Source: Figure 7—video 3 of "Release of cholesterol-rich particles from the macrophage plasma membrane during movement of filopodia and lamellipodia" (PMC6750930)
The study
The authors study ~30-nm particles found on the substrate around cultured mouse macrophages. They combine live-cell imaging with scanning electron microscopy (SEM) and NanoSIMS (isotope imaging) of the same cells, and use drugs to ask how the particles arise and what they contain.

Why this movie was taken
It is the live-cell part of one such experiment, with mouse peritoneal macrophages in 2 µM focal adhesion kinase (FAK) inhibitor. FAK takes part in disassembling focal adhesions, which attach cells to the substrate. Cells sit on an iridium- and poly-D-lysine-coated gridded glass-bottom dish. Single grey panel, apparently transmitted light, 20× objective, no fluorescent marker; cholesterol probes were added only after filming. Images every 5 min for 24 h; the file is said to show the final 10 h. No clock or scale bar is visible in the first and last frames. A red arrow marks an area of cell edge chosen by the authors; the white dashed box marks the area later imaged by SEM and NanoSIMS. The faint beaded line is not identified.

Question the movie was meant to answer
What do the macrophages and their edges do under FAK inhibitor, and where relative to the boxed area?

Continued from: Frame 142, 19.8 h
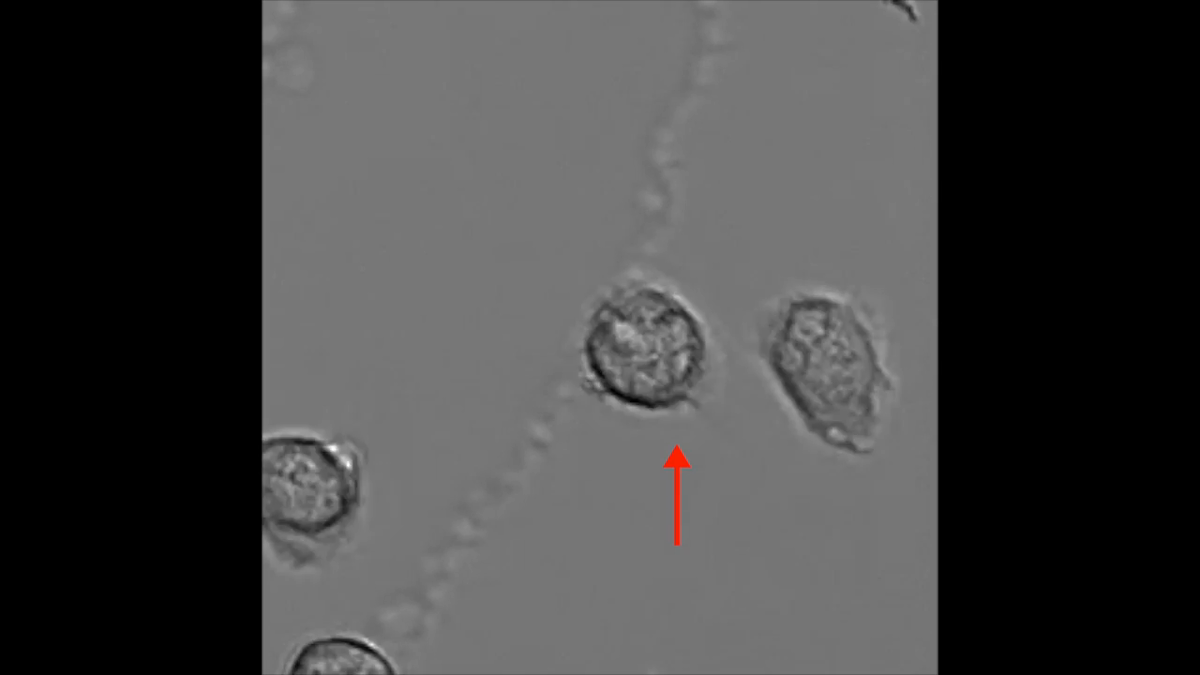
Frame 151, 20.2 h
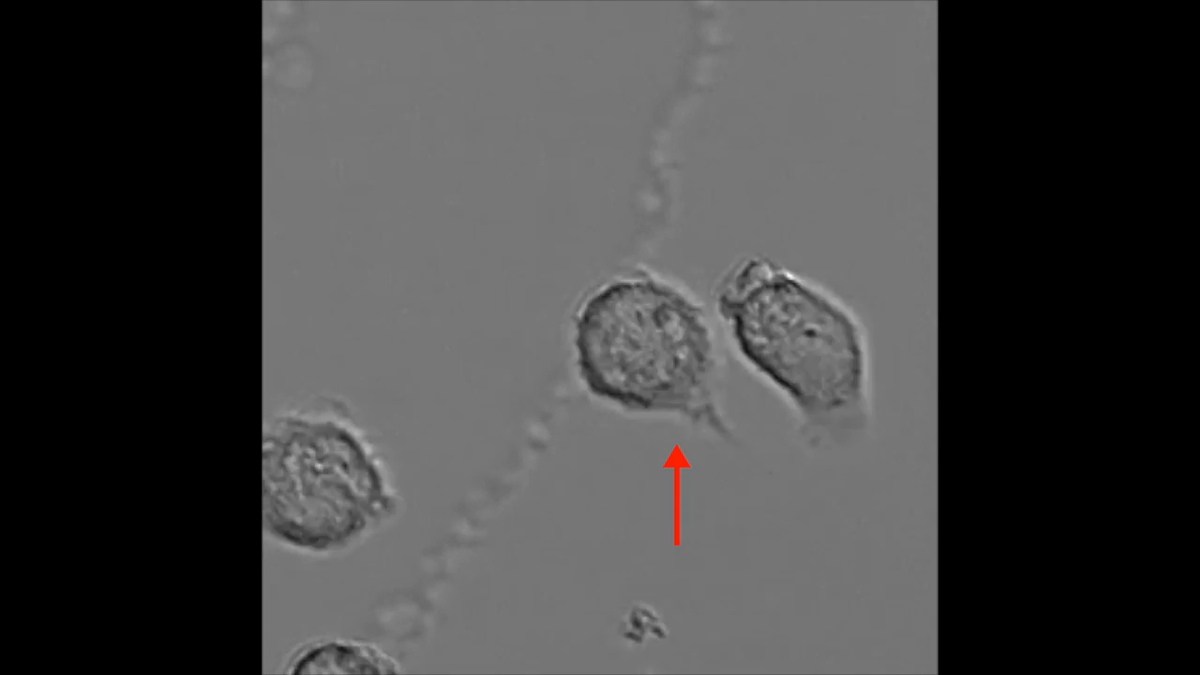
The rounder macrophage keeps a connection at its arrowed corner through a contraction and respreading, a second tether close to where the strand of 14.2–16.0 h lay. As its body narrows at 19.9 h, faint strands reach from this corner beyond the rim. They remain barely visible at 20.0 h, and by 20.2 h the cell has broadened and a thicker, forked process tapers outward along much the same line. Lamella has probably refilled around retraction fibres, although a newly grown protrusion is possible. The bright patch fades with respreading, which favours cell thickness over a vacuole.

The neighbour shifts its activity to the opposite end. Its narrow end holds a square lamella until 20.0 h; by 20.2 h its body has moved toward the rounder cell behind a folded, probably actin-rich ruffle, leaving only a thin sheet behind. The gap narrows without clear contact. A dark spot now over its body may be the earlier particle, but internalization remains unproven.

The marginal cell spreads, contracts and spreads again, so FAK inhibitor still permits rapid release.

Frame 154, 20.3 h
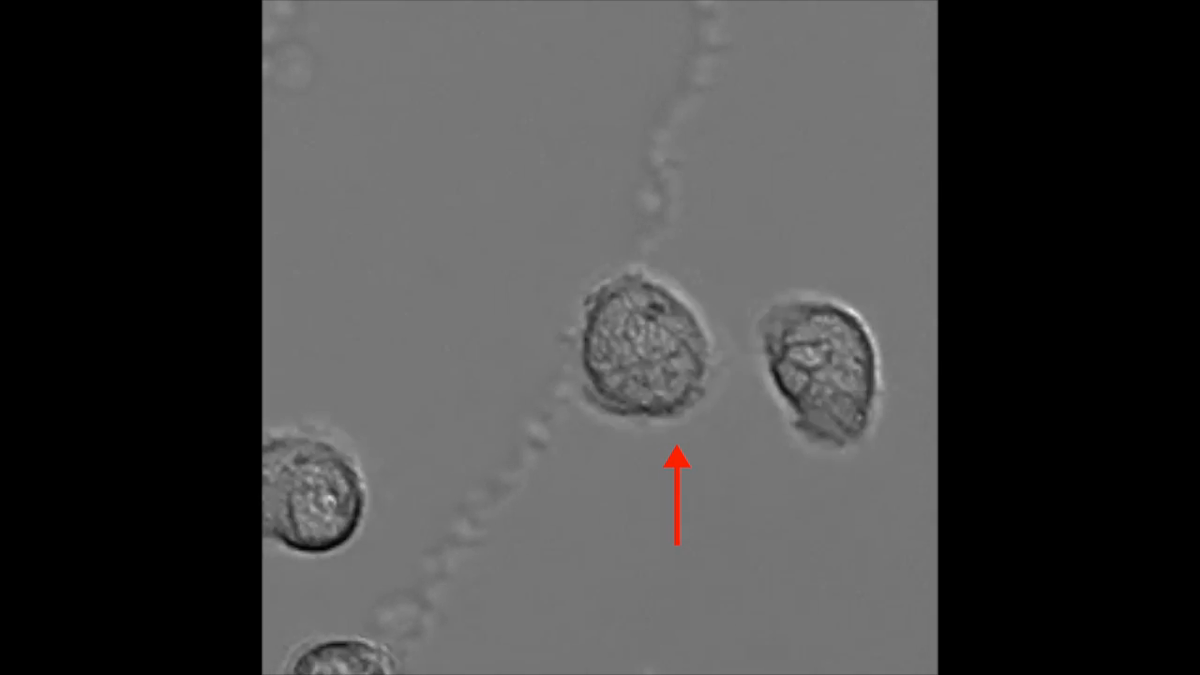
The rounder macrophage loses the forked process at its arrowed corner within one short interval, leaving a rounded, ruffled rim with no visible strand beyond it. This tether therefore held through a single contraction cycle, for well under an hour and much less than the strand that lasted until 16.0 h, unless retraction fibres too thin to see remain. The process was probably drawn in after its tip released, so FAK inhibitor has not made this site permanently adhesive. The body narrows only slightly.

The neighbour reverses its move toward the rounder cell. It collapses the folded front ruffle, leaves a thin sheet on that flank, and shifts back so that the gap widens. Its narrow end refills with a straight-folded lamella, and dark creases cross its body, probably dorsal folds gathered by contraction. The dark spot seen over it is no longer distinct, so internalization stays unproven.

The marginal cell rounds up into a smooth-rimmed body, with thinner cytoplasm toward the field edge.

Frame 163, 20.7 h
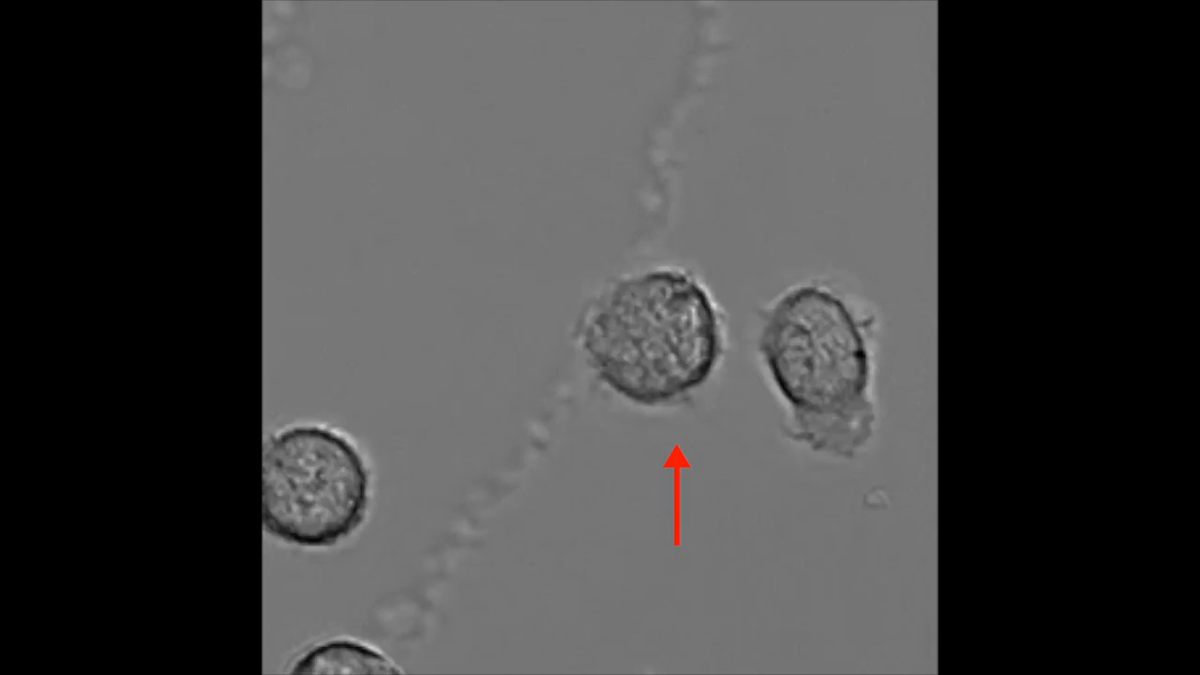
The rounder macrophage contracts in two steps on its arrowed side. At 20.4 h its thick body draws in and leaves a thin film at the corner facing its neighbour, and by 20.5 h that film is gone and the cell is a compact disc fringed with short spikes, probably retraction fibres or filopodia. This sheet therefore lagged the body by only minutes, again arguing against durable adhesion along the whole edge. By 20.7 h the cell protrudes a ruffled margin on the far flank, leaving a few faint spikes toward the arrow.

The neighbour flattens at 20.5 h, with thick cytoplasm gathered on its facing flank, then contracts into an oval and leaves a broad, ragged sheet at its narrow end and short strands on its outer flank. A dark spot at the outer rim may be the earlier particle or a fold. The small fragment beyond the tip appears abruptly, so drifting debris is likelier than shed membrane.

The marginal cell bristles with ruffles at 20.4 h, then rounds into a smooth disc.

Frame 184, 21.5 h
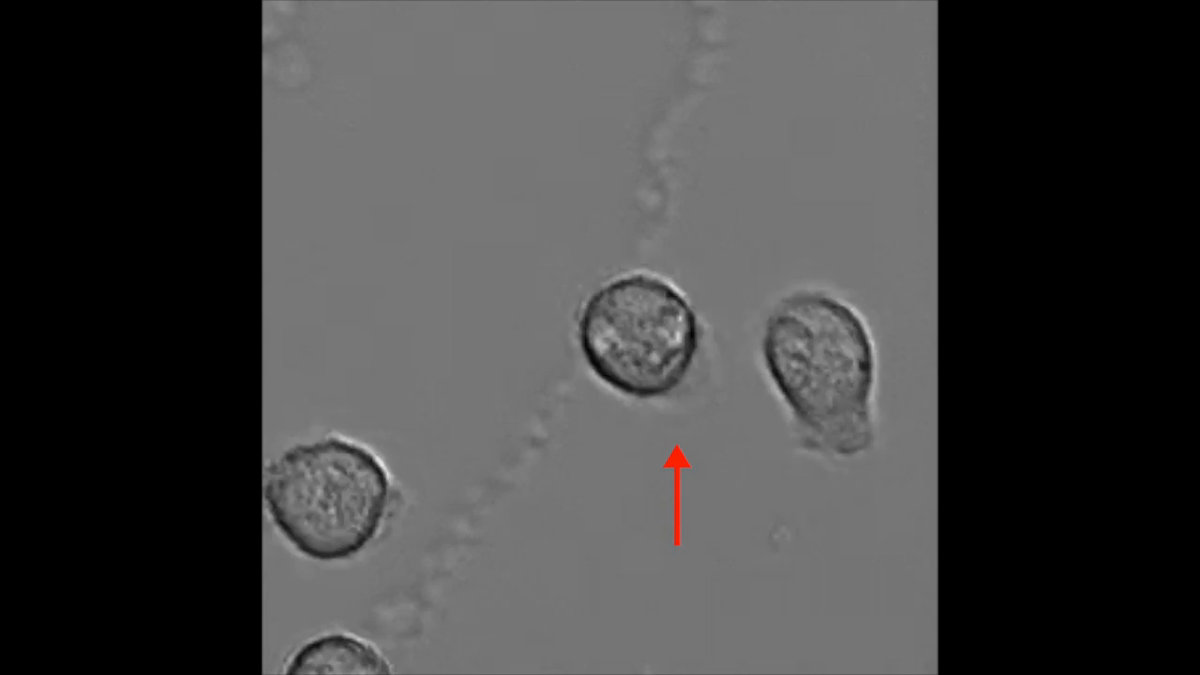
The rounder macrophage contracts toward the flank away from its neighbour, leaving a thin film on the arrowed side. The film is the latest of several short-lived sheets there: a ragged flap at 20.9 h folds into a dense knob at 21.0 h, the corner is nearly clear at 21.1–21.2 h, another flap stands at the corner facing the neighbour at 21.3 h, and it is largely drawn in by 21.4 h. A faint, smooth-edged sheet lies there by 21.5 h, beyond the compact body. It could be a lamella spread after 21.4 h or periphery that stayed anchored as the body pulled back. A separate film on the opposite flank at 21.1–21.4 h has largely gone, so attachment sites still turn over under FAK inhibitor. The bright patches again fit a thickened body.

The neighbour draws in its narrow-end sheet by 20.9 h, refills it, contracts and rebuilds a square, folded tip. Its dark flank spot persists throughout these shape changes, favouring a captured particle over a fold. The marginal cell throws out large ruffles at 21.4 h, then gathers most of them in and shifts slightly into view.

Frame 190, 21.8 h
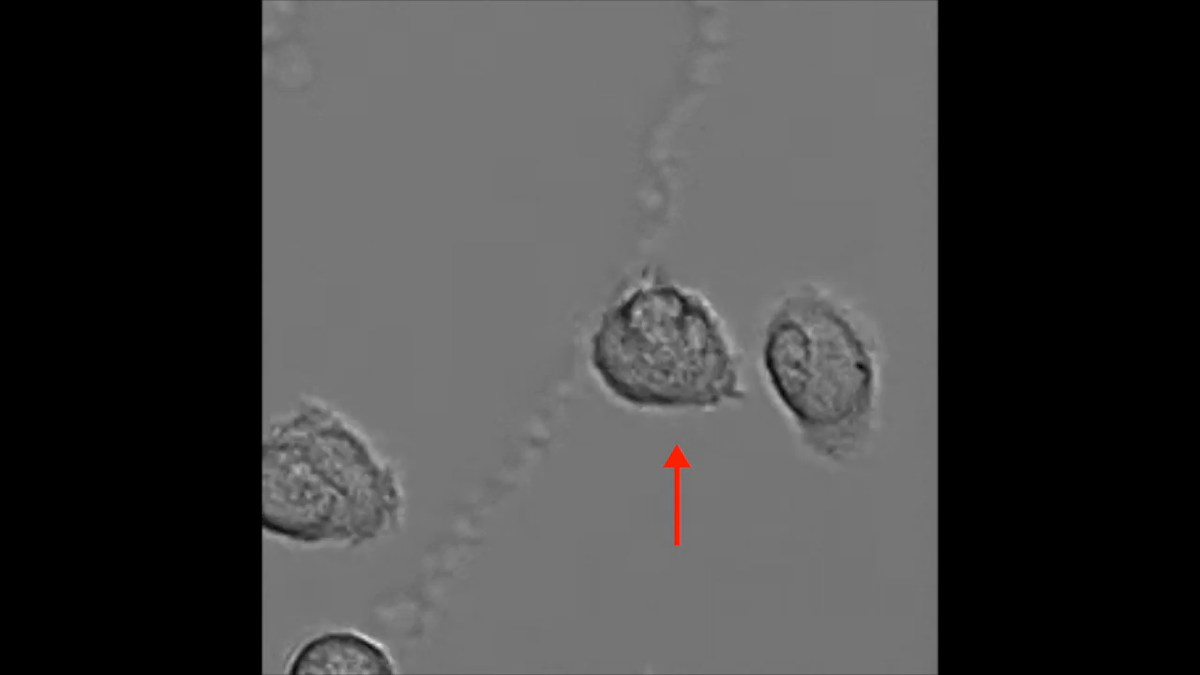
The rounder macrophage moves its thick body back over ground held by the thin film at 21.5 h, so that sheet marked a place the cell could quickly refill. At 21.7 h it flattens, with ruffles on the far flank and no clear film beyond the arrowed rim. By 21.8 h the body has shifted toward the arrow and its neighbour, ending in a smooth arrowed edge and a spiked corner, consistent with tension between anchored points. A small tuft on the opposite flank may be a trailing retraction fibre or a ruffle. Rounded bright areas bounded by dark creases there are probably dorsal folds, though macropinosomes are possible.

The neighbour narrows its tip to a ruffled stalk, then flattens it into a frayed sheet while spreading thin lamella from the opposite end. A rounded, sharply outlined region along its facing flank could be the nucleus showing through flatter cytoplasm, or a fold. Its dark flank spot persists. The marginal cell ruffles vigorously, then shifts its body outward beneath a broad lamella.

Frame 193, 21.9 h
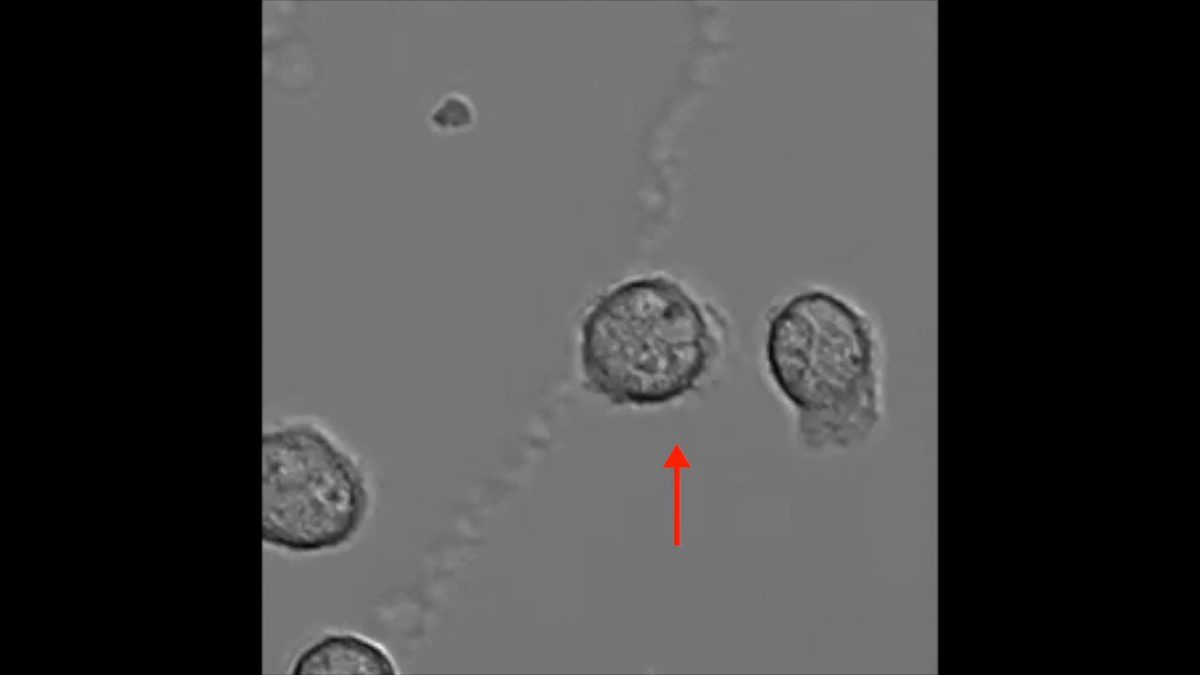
The rounder macrophage releases its spiked corner and contracts into a compact disc within minutes, so the anchors that probably held its arrowed edge taut were short-lived despite FAK inhibitor. The rim bends from nearly straight to round and draws back slightly, leaving short spikes, probably retraction fibres or filopodia. A thin flap outside the flank facing its neighbour could be lagging periphery or a new ruffle. The dark creases at the far flank have gone, which supports dorsal folds. The dark patch in this cell has recurred in much the same part of the body since filming began, so it is probably a lasting inclusion; the smooth, pale area beside it may be a macropinosome or a fold.

The neighbour withdraws the thin sheet from its far end, leaving a small tuft, and broadens its ruffled narrow end. The outlined region along its facing flank survives this change, modestly favouring a nucleus over a fold. The dark flank spot also persists.

The marginal cell pulls in its lamella and rounds up. The clump that appears far from all the cells is probably drifting debris.

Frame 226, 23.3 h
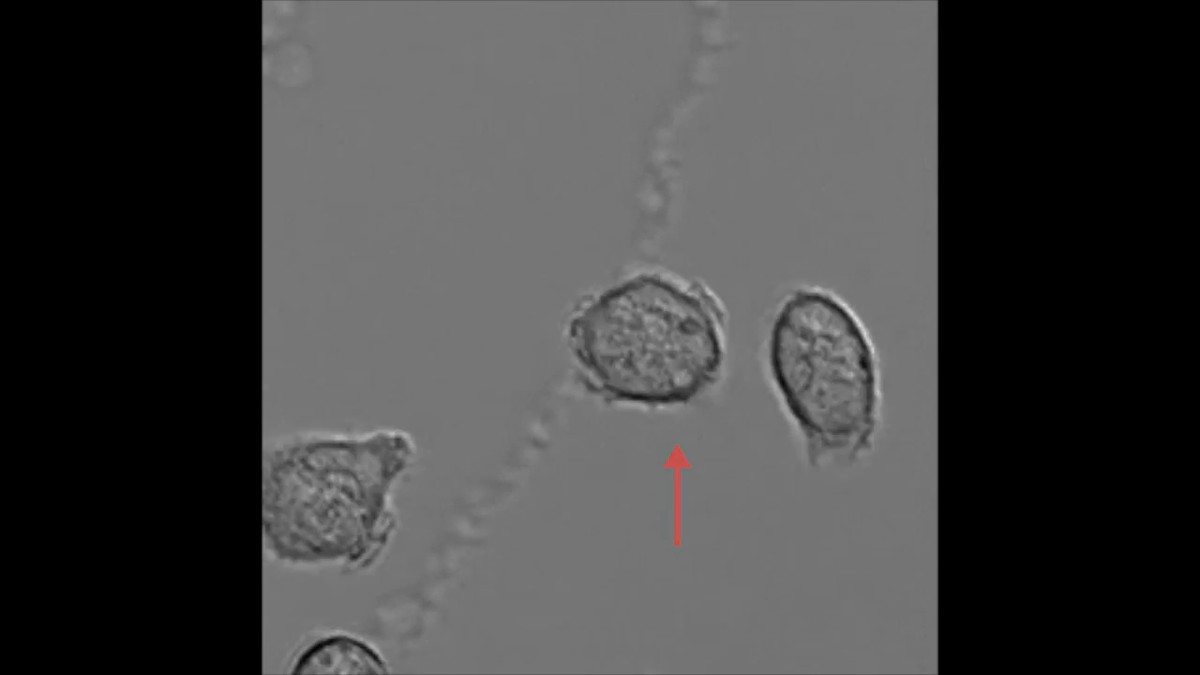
The rounder macrophage repeatedly lays a thin film at its arrowed corner facing the neighbour, then refills or clears it, so this site seems to be revisited rather than permanently anchored. A film appears there by 22.1 h and lags as the body shifts away at 22.2–22.4 h; the body has refilled the area by 22.5 h. At 22.6 h the cell throws a broad, ragged sheet from the flank away from its neighbour, reaching roughly a quarter of a cell width beyond its usual edge, and has withdrawn it by 22.7 h as it contracts with a bright centre. A film returns at the arrowed corner at 23.0 h and is gone at 23.1 h; by 23.2–23.3 h the cell has broadened with ruffles on other flanks. Its dark spot recurs through most of these shape changes, favouring an inclusion over a fold.

The two cells probe the gap between them: the rounder one holds a fine spike toward its neighbour at 22.0–22.1 h, and the neighbour points one back at 22.6–22.8 h, with no clear contact. The neighbour loses its spike on rounding, then elongates, leaving pronged strands at its narrow end, probably retraction fibres. The marginal cell puts out a projection at 22.6–22.7 h, lacks it at 22.9 h, extends another at 23.0 h, rounds up at 23.1 h and projects again by 23.2 h, so these are repeated short protrusions. The clump crosses the field and leaves, confirming drift.

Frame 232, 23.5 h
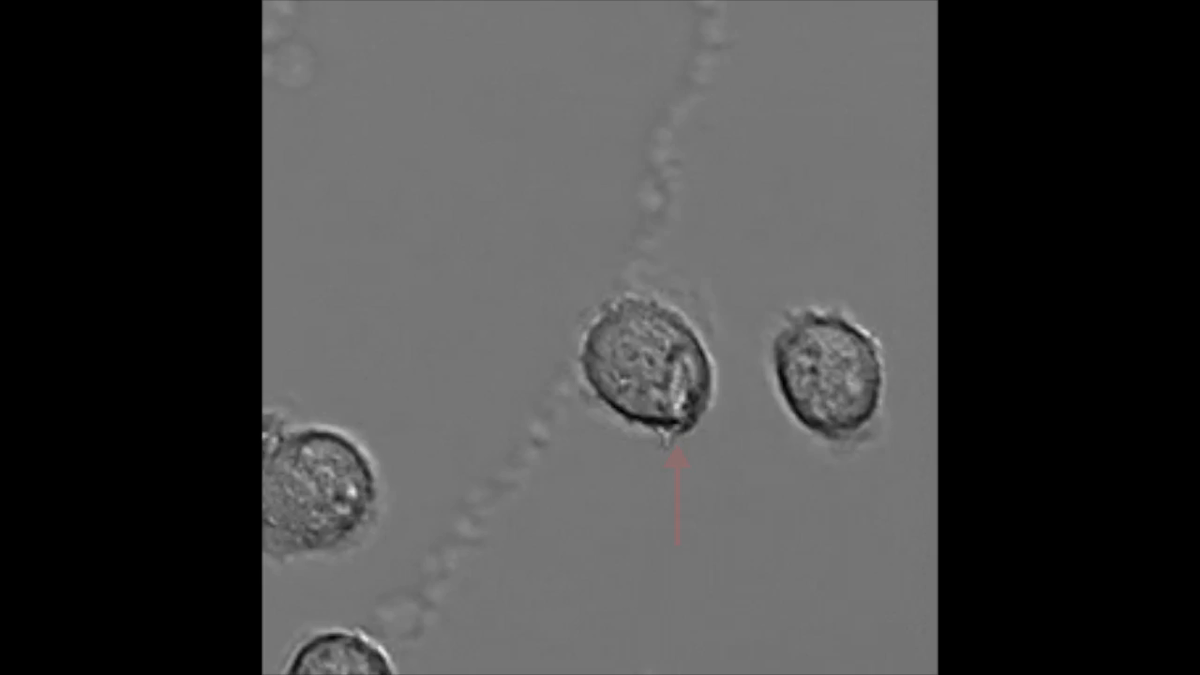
The rounder macrophage contracts hard, then moves its thick body toward the arrowed edge by roughly a fifth of its width, so it is still reworking this ground late in the treatment. At 23.4 h the body is small and bright-centred, with a ruffled sheet on the flank away from the arrow and a short strand beyond the corner facing its neighbour, possibly a retraction fibre. By 23.5 h the cell has broadened and refilled that corner with a dense fold, while a small forked spike projects from the arrowed rim, either a new protrusion or a residual tether. A very faint film remains where the opposite sheet was, probably lagging periphery.

The neighbour draws in its pronged strands and rounds up, with short spikes at its opposite end and only a trace at the old tip. The marginal cell loses its latest projection by 23.4 h and then rounds up, as it did after earlier ones. The dark spots in both central cells are no longer distinct, which leaves internalization unresolved.

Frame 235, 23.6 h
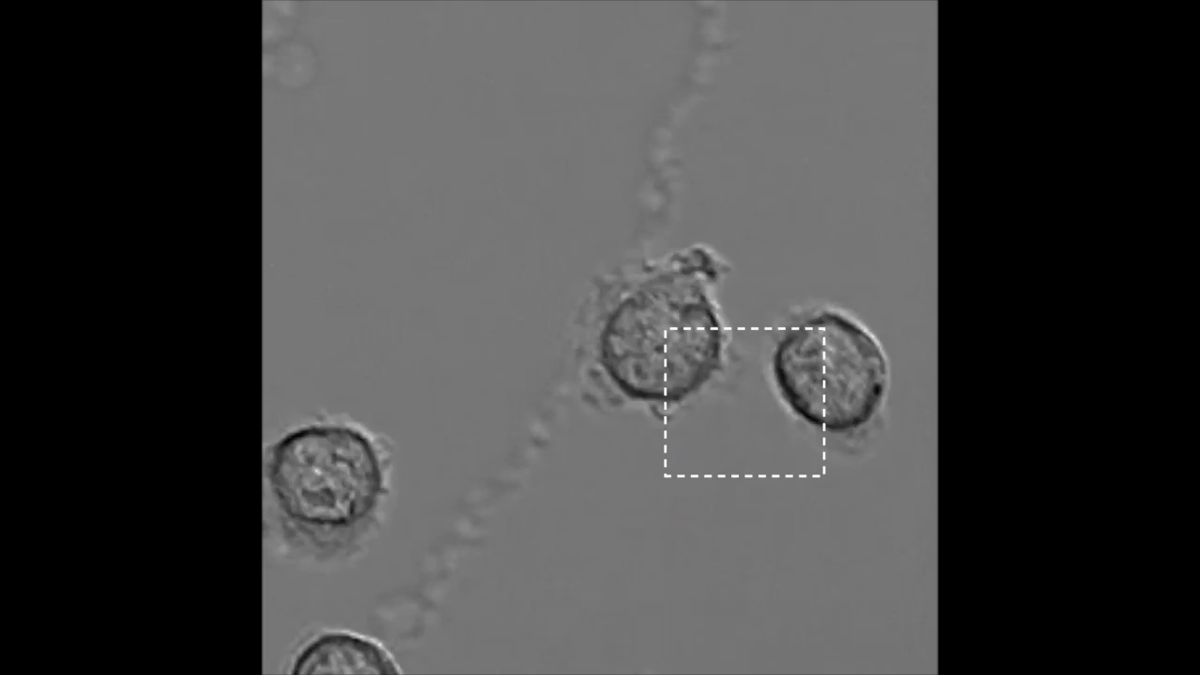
The rounder macrophage pulls its thick body off the arrowed ground within one imaging interval, by roughly a fifth of its width, so it gives back nearly all it had just gained. It throws a dense tuft, probably an actin-rich ruffle, from the opposite flank near the faint film seen at 23.5 h. The arrowed edge becomes a smooth arc with a small loop outside it. The forked spike is gone from its old position, which argues against a fixed tether there. Ragged texture on the flank away from the neighbour is either lagging periphery or fresh lamella.

The boxed area thus includes ground this cell has just vacated and has repeatedly covered, along with part of both cells. Any particles left there are unresolved here and await SEM.

The neighbour barely moves, and a dark spot again marks its outer rim, perhaps the earlier particle. The marginal cell contracts into a disc farther into view, leaving a thin sheet on one flank.

